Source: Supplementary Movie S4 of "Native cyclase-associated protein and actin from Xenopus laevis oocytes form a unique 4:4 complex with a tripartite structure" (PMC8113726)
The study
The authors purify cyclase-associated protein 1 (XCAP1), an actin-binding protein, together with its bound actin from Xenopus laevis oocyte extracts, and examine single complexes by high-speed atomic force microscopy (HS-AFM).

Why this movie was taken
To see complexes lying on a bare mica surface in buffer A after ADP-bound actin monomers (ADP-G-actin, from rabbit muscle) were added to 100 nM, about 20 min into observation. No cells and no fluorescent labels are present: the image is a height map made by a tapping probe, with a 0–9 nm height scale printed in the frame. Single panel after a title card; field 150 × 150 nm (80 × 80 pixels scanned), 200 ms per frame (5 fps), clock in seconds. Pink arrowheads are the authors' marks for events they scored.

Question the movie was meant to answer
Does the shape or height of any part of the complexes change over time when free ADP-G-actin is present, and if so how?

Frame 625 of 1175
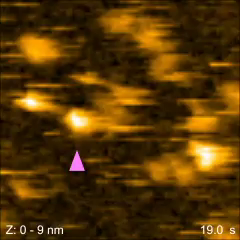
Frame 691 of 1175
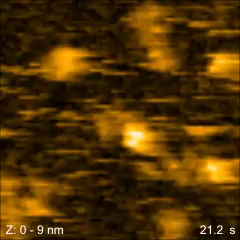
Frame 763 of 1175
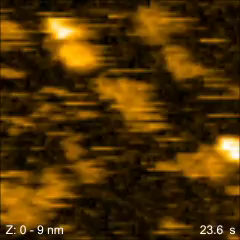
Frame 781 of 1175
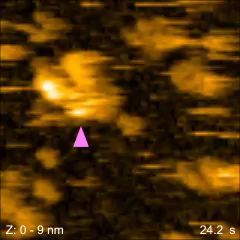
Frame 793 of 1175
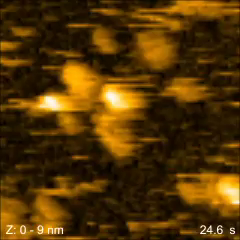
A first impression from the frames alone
All tall parts are lost for seven scans, then a full head returns and persists. Seen: the head at 19.0 s is gone by 19.2 s, the complex stays low and changes outline through 20.4 s, and a head stands from 20.6 to 21.2 s. The right-hand complex stays tall, so the probe still detected height. Established: mouse CAP1 C-terminal half binds ADP-actin at 25–100 nM. Inference: a lasting loss of more than a second, then return, is the best candidate here for actin release and docking. The one-scan rise to full height is harder to explain by two independent arrivals.

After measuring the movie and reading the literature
A complex loses and regains its tall arm
One protein complex stays low for about 1.4 seconds and then shows a tall arm again, an event the authors already marked, plotted and attributed to actin leaving and rebinding, although the movie cannot show the actin itself.

The tests that would prove the cause, a concentration series and crosslinked actin, cannot be run on this material. What follows separates what is seen from what is inferred.

Seen, in one complex: the peak is 3.2-4.8 nm in 7 of 7 scans from 19.2 to 20.4 s, then 7.0-7.5 nm from 20.6 to 21.2 s. The right-hand complex stays at 7.0-7.9 nm in the low scans, so the probe was reporting height. It falls below 5 nm in only 1 of about 174 scans after 2.8 s, which argues against chance misses.

Three details weaken the first reader's account. The head at 19.0 s is a one-scan flash on a complex low in 11 of 13 scans, with tall mobile bodies close by. The returning head lies 33.5 nm away and may be the other arm. Low spells recur in both complexes followed, and a rise to full height in one scan occurs in 7 of 7 gains, so neither feature is special to this episode.

The likeliest cause, about 65%, is the authors' own: ADP-actin leaves and rebinds. They report conversions of 0.14 with added ADP-actin (19 samples) and 0.03 without (6), and no such objects with actin alone (3). S2 shows no tall head on its complex, and Figs. 3B and 4B stay low. From Fig. 5D I infer 0.47 gains per low arm and 0.23 losses per high arm per second, an apparent dissociation constant near 49 nM with a rough range of 14-164, and a probability of 0.26 for a both-low spell of at least 1.4 s. The episode is ordinary under this model.

Against it: one-scan flashes are mildly more common than one loss rate predicts (P = 0.115), some conversions occur without added actin, tall bodies move free of the complex, and an automated count finds 41 gains where the authors mark 13. Tipping of a loaded arm stays possible for this event. The one-scan rise disfavours two fresh independent arrivals, but not tipping, cooperative binding or a single actin.

The event is fully in the source paper: arrowheads in the movie at 19.0 and 20.6 s, and the zero level and return plotted in Fig. 5D. A 2025 paper from the same groups adds six arm states. Nothing beyond a rough dwell-time estimate is new here.

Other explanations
1. Arm tips or flattens on mica with actin still bound (about 22%). For: mobile tethered arms, heavy streaking, one-scan flashes, and the authors' own 0.03 conversions without added actin. Against: the actin dependence in Fig. 5E. Needed test: crosslinked actin-CARP; cannot be run here.
2. The tall part belongs to a neighbour or mobile body (about 10%, mainly for 19.0 s). For: tall bodies at (7,58) at 18.8 s, (30,102) at 19.0 s beside the head at (77,121), and (24,19) at 19.4 s; also 17.2-17.4 and 23.6-24.0 s. Against for 20.6 s onward: the head stays joined to the body for about ten scans.
3. Random missed detection (under 3%). After 2.8 s the right complex falls below 5 nm in 1 of about 174 scans. Weakness: that complex has its own low spell before 2.8 s and may differ.
4. One actin or two per arm: two independent arrivals would share a scan about 9% of the time, yet 7 of 7 gains reach full height in one scan. This disfavours two fresh independent arrivals, but one actin may suffice, binding may be cooperative, the first may be hidden in the low class, or the arm may tip.

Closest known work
PMC8113726 (source, opened) is the nearest: same event, same complex, same interpretation. Left over: only a rough dwell-time estimate from its own plot.
PMC12363965 (same groups, 2025, opened at passages): XCAP1-actin on mica sorted into six states by arm brightness, each arm taken to bind two actins reversibly; static states, no low dwell times.
PMC5951797 (opened at passages): CARP dimer with two ADP-actins and affinity classes for C-CAP; structural and biochemical.
PMC13703239 (opened at passages): review; the passages discuss the later AFM study on filaments and do not re-analyse arm conversions.

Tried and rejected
Held frames, non-linear palette and loss of probe contact were tested and rejected. An automated head count gave 41 gains and 39 losses, far above the authors' 13 gains; it counts flicker and neighbours, so it was not used for rates, but it shows that event counts depend on the scorer. Footprint volume scattered from 895 to 1872 nm3 in the low scans, too much to count actins. Arm pairing in S1 was too ambiguous to time the rise at 66 ms. My earlier use of S3 with a 5.5 nm threshold was invalid because its scale ends at 5 nm, and is withdrawn. Ten scans of the central complex lie at 5.0-6.3 nm; some touch the pillar, so they do not establish an intermediate state.

